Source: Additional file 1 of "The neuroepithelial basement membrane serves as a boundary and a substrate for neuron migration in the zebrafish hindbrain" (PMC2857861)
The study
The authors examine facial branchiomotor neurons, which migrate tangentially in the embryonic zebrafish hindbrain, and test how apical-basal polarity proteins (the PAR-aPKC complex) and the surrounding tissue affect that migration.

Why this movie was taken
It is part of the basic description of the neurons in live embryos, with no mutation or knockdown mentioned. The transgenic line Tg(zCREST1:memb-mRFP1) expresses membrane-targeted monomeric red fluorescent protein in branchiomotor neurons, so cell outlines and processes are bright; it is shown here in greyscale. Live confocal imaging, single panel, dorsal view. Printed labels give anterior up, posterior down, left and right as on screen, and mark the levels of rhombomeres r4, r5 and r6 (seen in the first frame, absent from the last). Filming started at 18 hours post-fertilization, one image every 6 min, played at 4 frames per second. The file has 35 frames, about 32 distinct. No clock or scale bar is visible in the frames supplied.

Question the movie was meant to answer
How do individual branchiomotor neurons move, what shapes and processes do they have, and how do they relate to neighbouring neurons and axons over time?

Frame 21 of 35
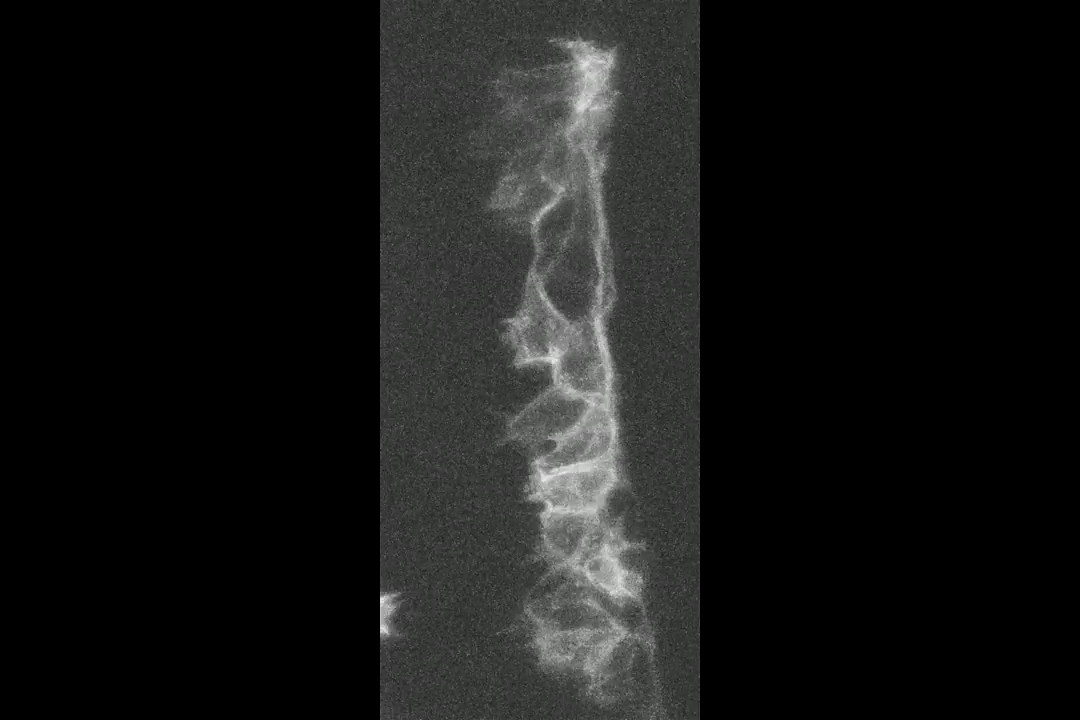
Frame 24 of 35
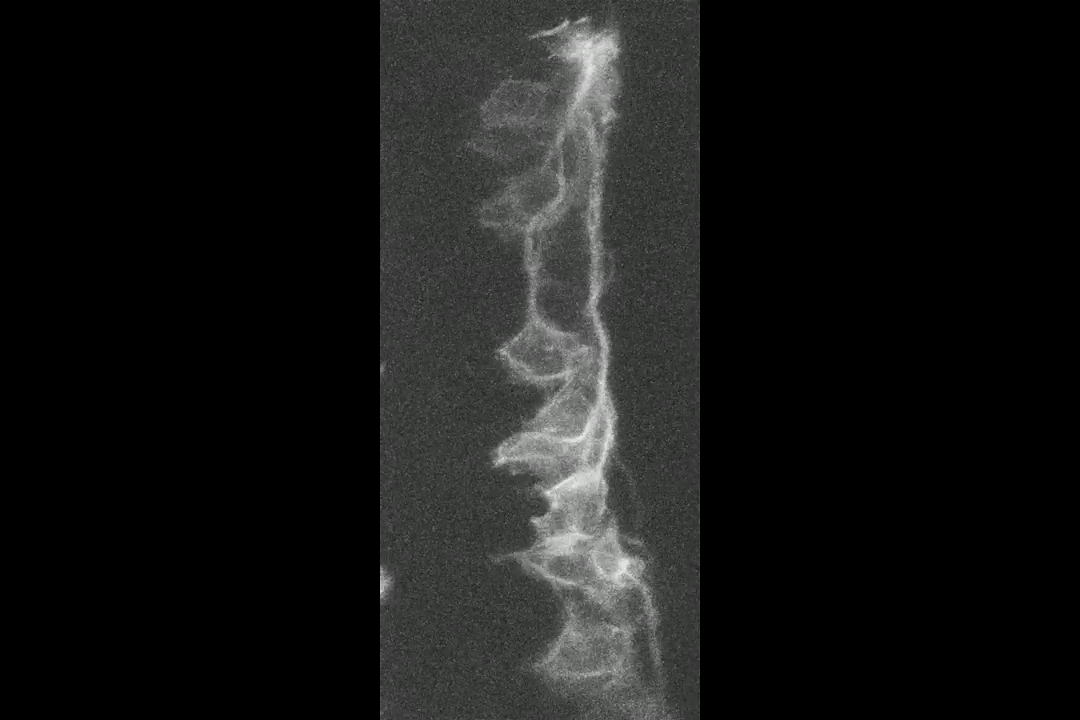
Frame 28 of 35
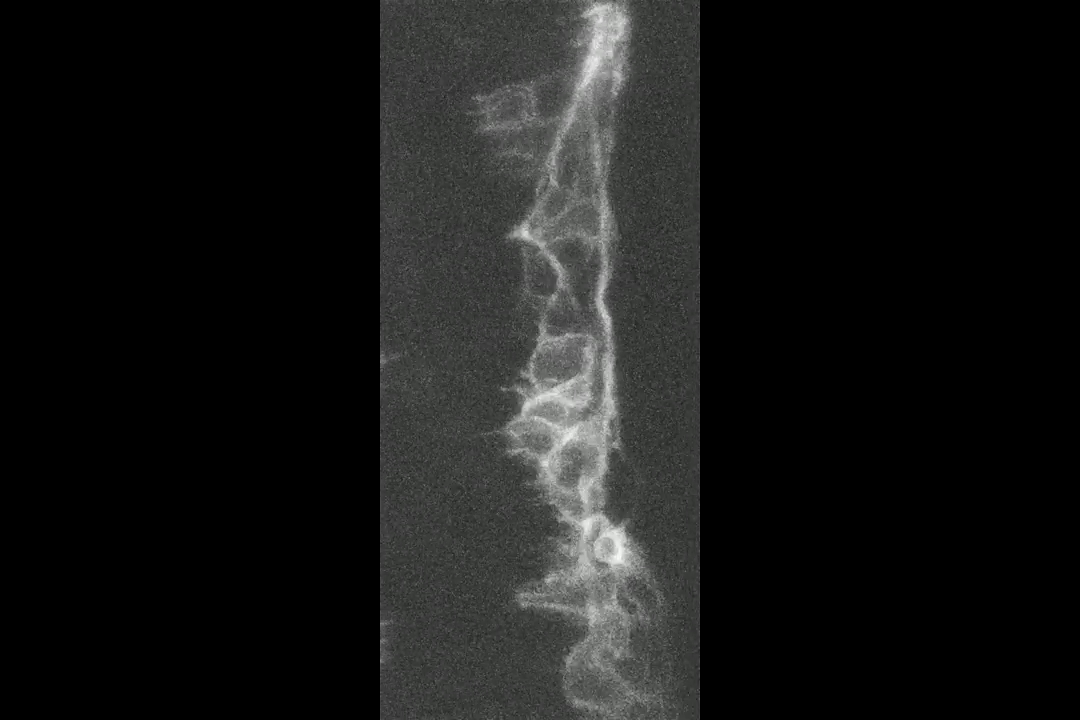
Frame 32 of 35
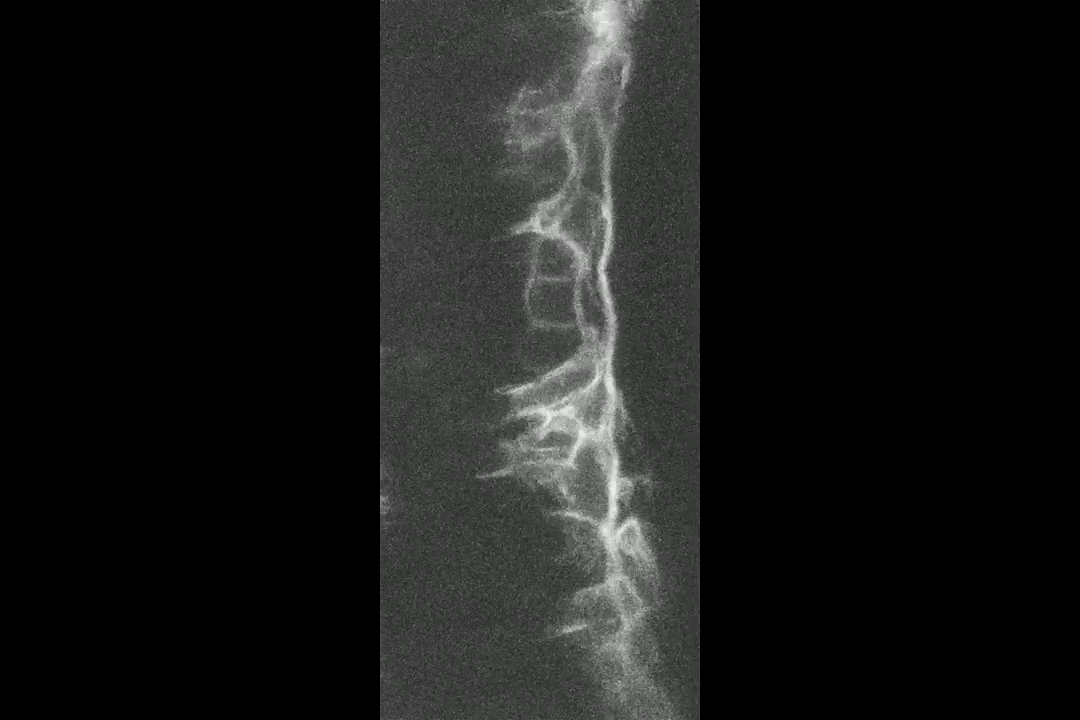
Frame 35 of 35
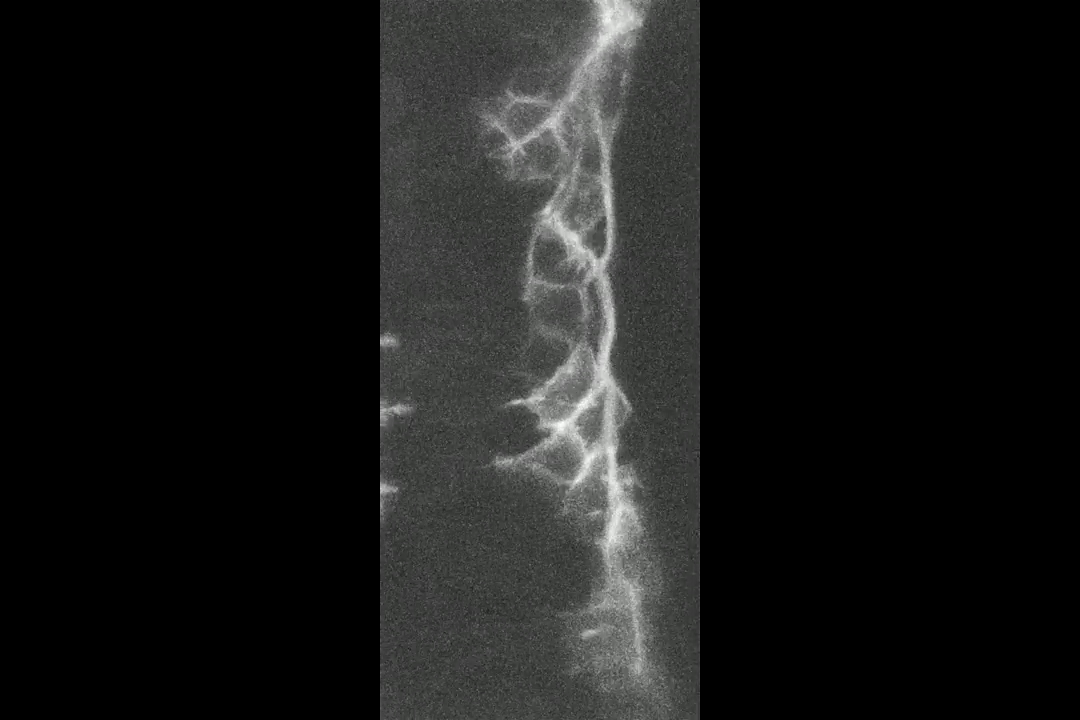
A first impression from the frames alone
Somata slide back past a fixed bend in the bundle while migration looks stalled. Frames: the bundle has a medial bend that creeps anteriorly, as do the r4 end (until it leaves the field) and the compact lateral r6 cell. The transverse wall between two boxes lies anterior to the bend around frame 29 and posterior to it by frames 33-35. Inference: if the bend is a tissue landmark, these cells advance posteriorly by a good part of a cell length while forward drift hides it. This corrects my notes, which said the last 40 min had little advance. It also suggests that part of the r4 'stretch' is whole-field drift.

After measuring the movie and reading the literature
A cell row slips past a bundle kink
In one fish embryo, one row of young motor neurons slid about one cell length backward past a kink in their axon bundle, and forward drift of the tissue in the picture probably made their progress look smaller than it was.

The test this claim most needs, tissue labelled in the same embryo, cannot be run on this movie. What can be shown is narrower than the first reader's title.

One row of box-shaped neurons slips past one kink in its axon bundle. The kink moves forward on screen from y=289 to 270 between frames 29 and 35. The wall between two boxes moves backward from about 265 to 283, and the rear wall from about 303 to 332 (hand readings). The wall crosses the kink between frames 31 and 32; the slip is 37-48 pixels, about a cell length. Automatic tracking of the box gave only 11 pixels and failed a forward-backward check, so the wall's identity is probable.

The migration does not look generally stalled. Of seven soma patches, four moved backward on screen by 11-29 pixels and three stayed within four; only three of the seven tracks pass the forward-backward check.

Nor is the kink fixed. Its net travel matches the r6 cell and the r4 bundle (23, 21 and 21 pixels), but two other patches move less (13 and 7), and it jumps 11 pixels in one step while the r6 cell barely moves. A neighbour's process meets it in frame 35. Against the r6 cell the walls advance 35-46 pixels, but that cell is unproven as a landmark.

Other embryos support drift. In file 2 the r5 tissue drifts forward 110-124 pixels in 22 frames, and the field is re-centred later. In file 4 two tissue regions drift 46-48 pixels anteriorly in an hour. So drift appears in two of two other movies opened. Against r5, 17 of 26 patch-intervals in file 2 run backward by more than 10 pixels and none forward by more than 10; only two of 26 are level on screen. Drift there disguises migration, but a level appearance is rare. One bow of the bundle in file 2 follows r5 for about 14 frames and then leaves it, which counts against bends as landmarks.

None of this is new biology. The paper reports migration in contact with axons and measures speed from the r4-r5 boundary, which cancels drift. PMC5055392 corrected drift in its own movies. What remains is a caution about reading screen positions in Additional file 1. The cause of the drift, and any mechanical role for the kink, are untested.

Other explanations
1. The bend is a movable kink where neighbouring processes join or pull the bundle, so part of the slip is kink travel. For: a bright process approaches in frames 30-34 and joins in frame 35; jumpy bend; file 2 bow departs from r5. Against: net travel equals the r6 cell and r4 bundle, and 18-29 px of the slip is wall motion on screen. Contributor 0.45; whole explanation 0.1.
2. Wall swap or a cell entering focus. For: dim outlines, shape change in frames 29-31, correlation 0.53 and forward-backward error 9 px. Against: anterior-wall steps are 10, 4, 0, 4, -2, 2 px and both walls advance together. 0.15.
3. Drift alone. Against: walls and bend move in opposite directions. Below 0.05.
4. Tilt or depth change in projection: untestable here. 0.05.

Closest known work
PMC2857861 (source; passages opened): same migration along axons, measured against a tissue boundary; does not describe this bend or drift. PMC5055392 (passages opened): nearest outside paper; facial neuron timelapse with 'Embryo drift was corrected using ND alignment function', and it summarises Wanner and Prince on a pioneer axon guiding followers; differs in isl1:GFP and cadherin-2 disruption. PMC4798406 (passages opened): filopodia of these neurons; no bend or drift in the passages. Wanner and Prince itself was not found. Left as new: only that the screen positions in file 1 understate movement for this row.

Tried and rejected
Opposite-side cells as reference: intermittent. r4 medial cells as reference: correlations 0.58-0.79, -7 px, possibly migrating. Bend as exact landmark: rejected. In file 2 the bow stayed at 492-504 px in the r5 frame for frames 48-62 while r5 moved 70 px, then 516-530 in frames 64-68; the trace jumped to another bow by frame 70. My earlier reading that cells in file 2 generally look level on screen: rejected, since only 2 of 26 patch-intervals do; most still drift forward, only less than r5. Those patches can include bundle and overlap in time, so they are not 26 cells. General late stall in file 1: not shown. File 4 somata by eye: three of four separated cells look roughly level over the hour while tissue drifts; not tracked.

